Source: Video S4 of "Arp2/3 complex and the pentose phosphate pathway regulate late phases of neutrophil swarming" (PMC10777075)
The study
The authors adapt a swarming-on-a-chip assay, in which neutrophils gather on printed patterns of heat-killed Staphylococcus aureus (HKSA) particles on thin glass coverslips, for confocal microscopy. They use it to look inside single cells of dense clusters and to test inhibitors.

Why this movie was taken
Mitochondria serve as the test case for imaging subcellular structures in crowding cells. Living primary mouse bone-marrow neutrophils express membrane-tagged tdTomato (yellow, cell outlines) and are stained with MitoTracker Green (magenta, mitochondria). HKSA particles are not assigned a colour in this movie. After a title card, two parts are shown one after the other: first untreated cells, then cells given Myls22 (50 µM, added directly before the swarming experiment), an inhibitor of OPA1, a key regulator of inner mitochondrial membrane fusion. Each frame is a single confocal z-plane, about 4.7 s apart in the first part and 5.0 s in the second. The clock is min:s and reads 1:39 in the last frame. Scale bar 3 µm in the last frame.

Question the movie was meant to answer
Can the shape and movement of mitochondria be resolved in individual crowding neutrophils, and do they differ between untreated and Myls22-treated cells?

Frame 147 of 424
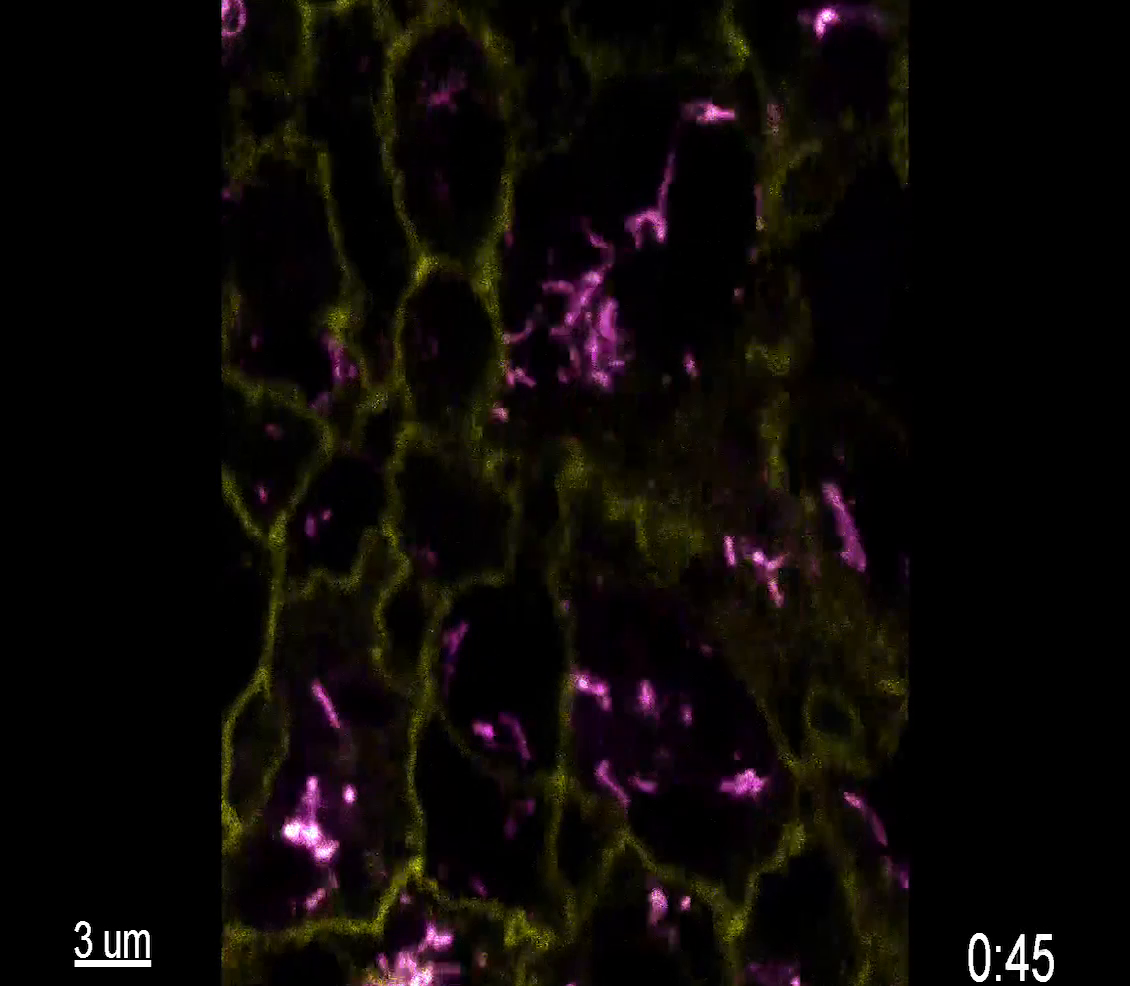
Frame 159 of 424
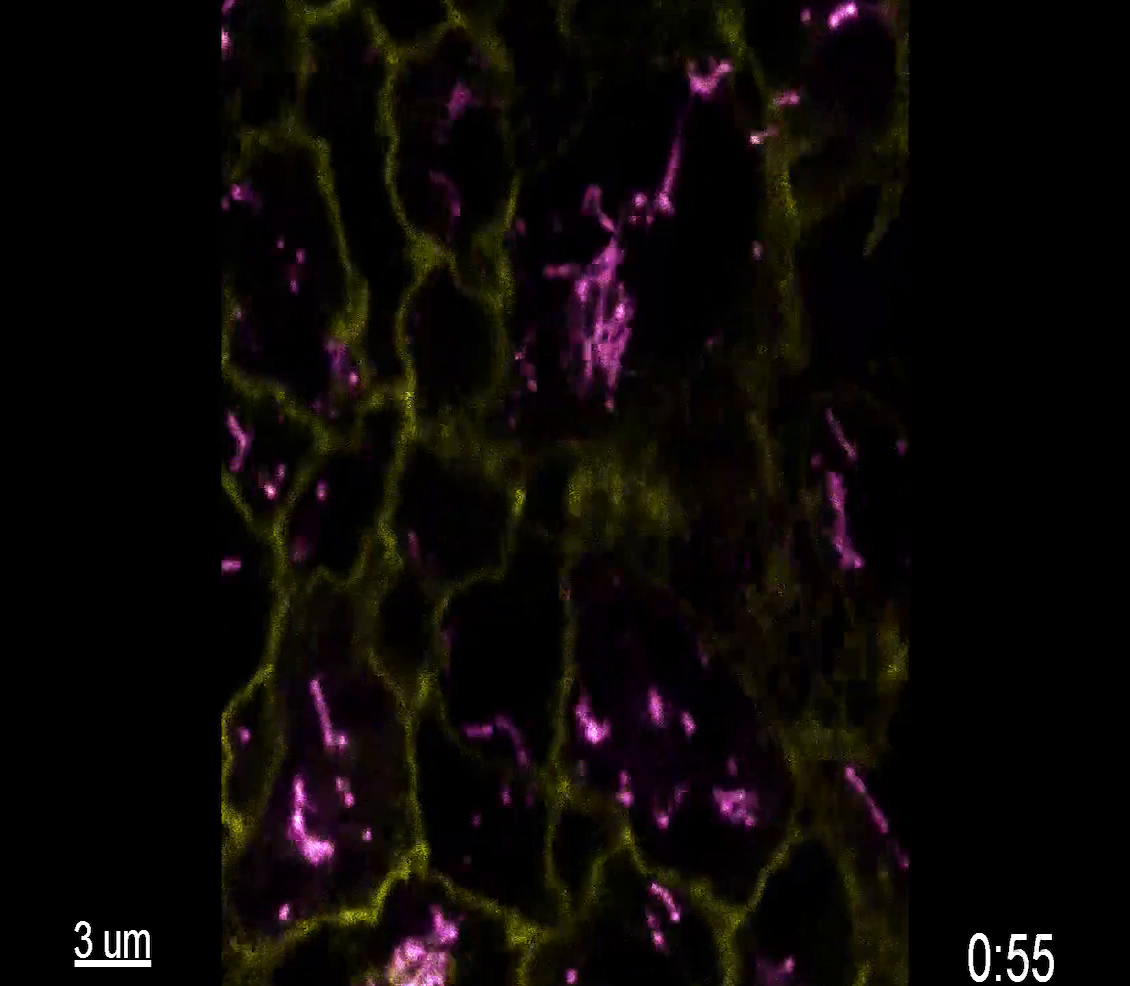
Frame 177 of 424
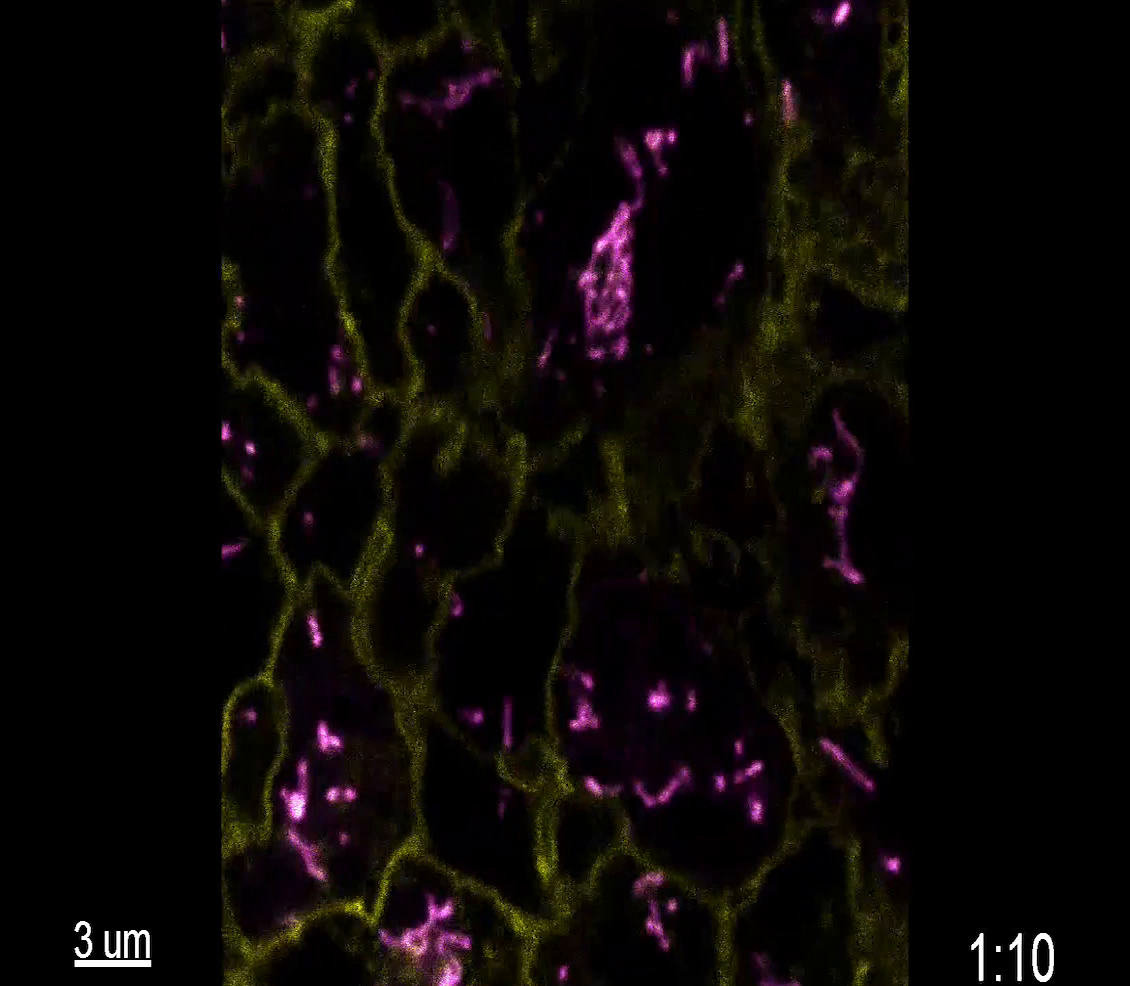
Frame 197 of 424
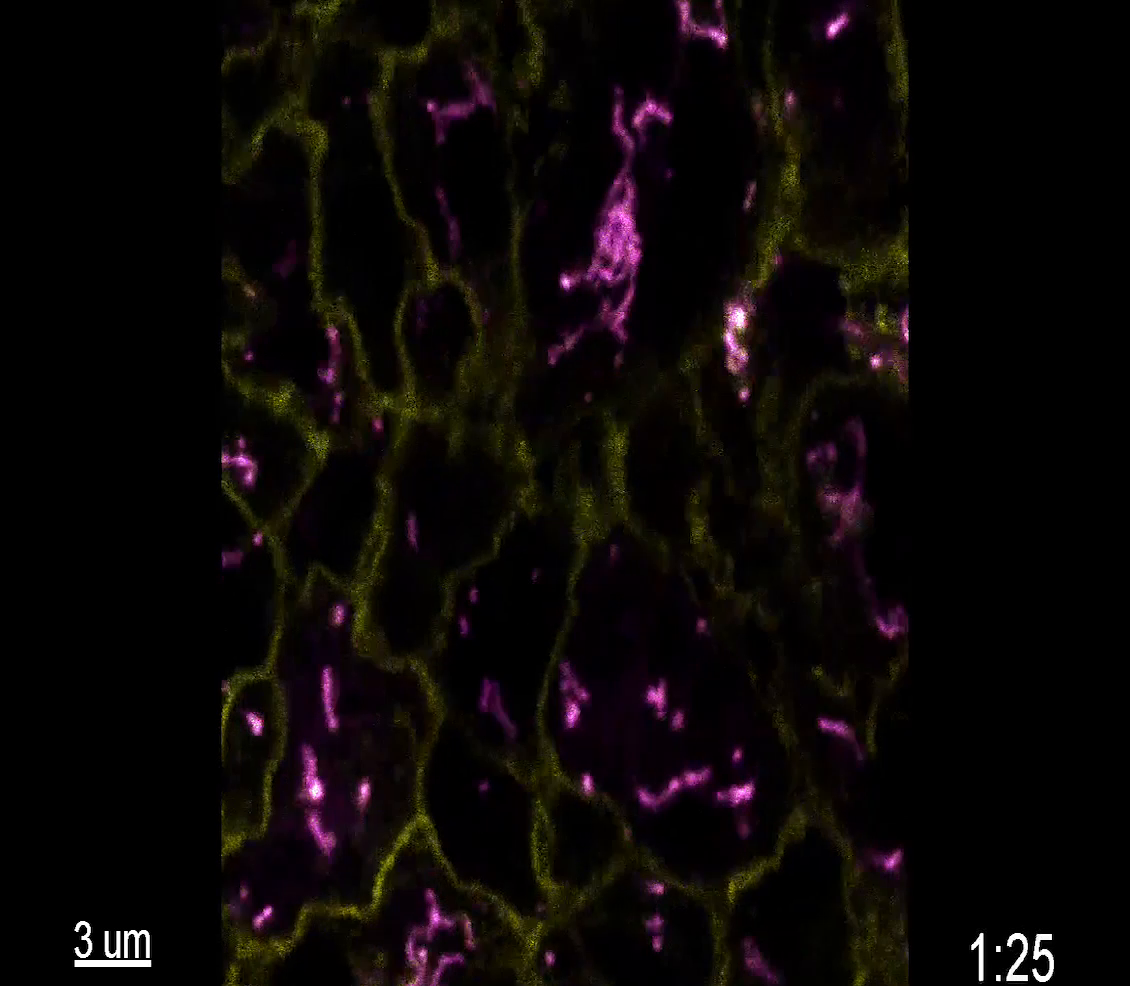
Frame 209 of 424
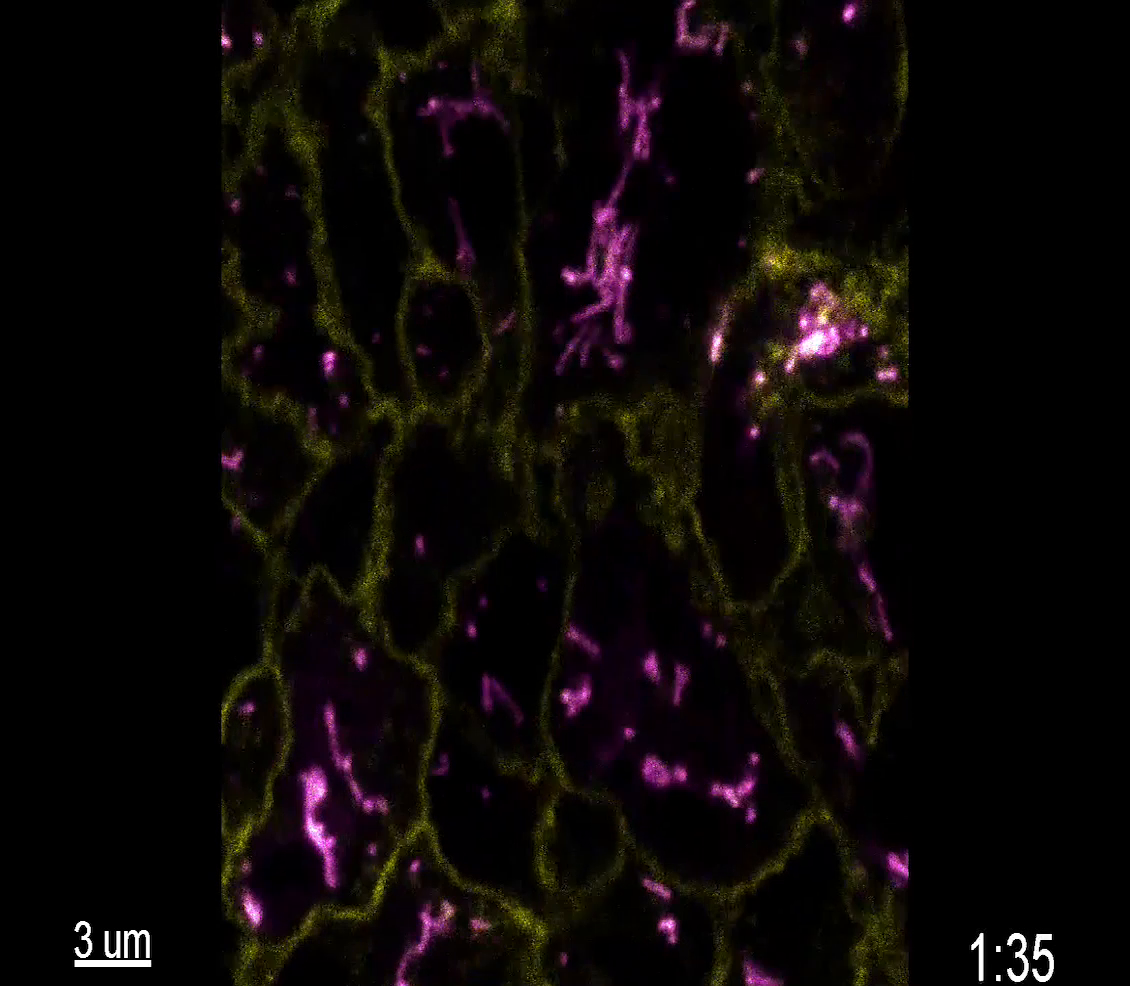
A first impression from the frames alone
A mitochondrial network gathers into a bundle, mesh and spindle, then splays. Seen: a bushy mass becomes parallel strands at 0:55, a mesh at 1:10, a spindle about 8 µm long at 1:25 and a brush with a neck at 1:35. The axis stays similar and much of the cell around it is free of mitochondria. Neighbours show scattered pieces instead. Inference: this looks like coordinated reorganisation along a cell axis, perhaps by microtubules from the centrosome or actomyosin compression. It could accompany repolarisation. Tilting of the network through the plane certainly contributes.

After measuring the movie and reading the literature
Mitochondrial net reshapes beside the likely nucleus
In one crowded mouse neutrophil, a net of mitochondria that was clustered from the start, beside what is probably the nucleus, looks more parallel and elongated for about half a minute and then splays at one end, but one image plane cannot separate real rearrangement from tilting.

The tests that would decide this finding cannot be run here: there are no volumes, no DNA dye and no cytoskeletal marker. One test that could be run, whether the cell is being squeezed, came out against it: the likely nucleus did not narrow over time or as the net aligned.

What is seen concerns one cell. The large upper neutrophil has an unusually connected mitochondrial net. Among the 20 separate images of the untreated part, those from 0:55 show parallel strands, a mesh, a necked spindle and a brush. An alignment measure stayed at 0.18-0.37 for eleven images, jumped to 0.59 at 0:55, remained near 0.48 until 1:10, dipped to 0.25-0.32, and ended at 0.42-0.49. Elongation grew from about 2 or less to 3.7-4.9, then dropped to about 2 with the splay. The axis barely moved, and the largest piece at 1:25 was 7.1 um long. Video compression is not the cause: repeats of one image agree within about 0.005, and other mitochondria show no common drift in orientation.

Parts of the description fail. The net does not gather, because more than half of the mitochondrial area was already one piece at 0:00. Nor is the alignment special: of two neighbours measured, one was more aligned and also rose, while the other fell. Single images of Myls22-treated cells reach high values too, though measured on fewer pixels.

The empty area beside the net is an oval dark in both channels, probably the nucleus. Mitochondria lying along a long nucleus would keep one axis without any special mechanism. Microtubule guidance is plausible from human neutrophils in Figure S2A, but untested here.

How much true reshaping occurred is open. In-plane mitochondrial area fell and partly recovered and membrane signal dimmed. Tilting through the plane could give much of this; change at constant axis argues only mildly against it.

The source paper reports fused shape and size. Its Figure 2B shows this cell slightly earlier, and Figure S2B a similar bundle in another cell, both without comment on alignment; Figure 1 has no mitochondria. The nearest paper opened describes connected mitochondrial networks placed around the nucleus in moving zebrafish neutrophils. What is left as new is one shape sequence in one cell, of unknown cause.

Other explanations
(1) Apparent change only: an unchanged 3D net tilts or drifts through one plane (about 30%). For: in-plane area falls and partly recovers; strands at the left vanish; single z-plane. Against: order and elongation change at a fixed axis, and in-plane rigid matching gives 0.65-0.81 with rotation mostly 0 deg; but the two neighbours give comparable matches and out-of-plane tilt escapes this test.
(2) Specific coordinated reorganisation by centrosomal microtubules or actomyosin, linked to repolarisation (about 8%). For: fixed axis, necked spindle, order rise from 0.36 to 0.59 within one interval. Against: clustered from the start, order dips again, one of two neighbours also rises, the void does not narrow, no marker and no migration measured.
(3) Compression or display artefact as sole cause (about 2%). Against: re-encoded repeats agree within about 0.005 and the rest of the field shows no orientation drift. For: visible blockiness from frame 121.

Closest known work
Nearest, opened at passages: PMC5897731: zebrafish neutrophils in vivo have tubular, interconnected mitochondria at front and rear relative to the nucleus, followed during migration and reversal. Same: a connected, moving net arranged by the nucleus. Left as new: only the bundle/mesh/spindle/brush sequence in one crowded mouse neutrophil, cause unknown.
PMC7491649 (opened at passages): states that a highly fused, dynamic tubular network in neutrophils was already reported (citing Maianski 2002, Zhou 2018).
PMC4197085 (opened at passages): the MTOC moves constantly around the nucleus in migrating medaka myeloid cells (230 counts, 7 leukocytes); a possible mechanism; no mitochondria in the passages read.
PMC10777075 (source, opened at passages): fused mitochondria in crowding neutrophils.

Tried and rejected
Squeezing of the cell as driver: void width unchanged over time and not narrower with higher order. The per-frame void segmentation had suggested narrowing, but it leaks in several acquisitions and the fixed-row width does not agree. Compression bias towards vertical: tested, not found in other mitochondria or membranes (rho 0.07 and 0.26). Largest-component shape at a fixed threshold: broke up and rejoined (Feret 2.3-6.1 um). In-plane rigid registration: does not single this cell out (neighbours 0.57-0.91). Lower-left cell as a 'scattered' contrast: fails. Myls22 ROIs: mean order 0.27-0.41, no common trend. Literature searches: checks.

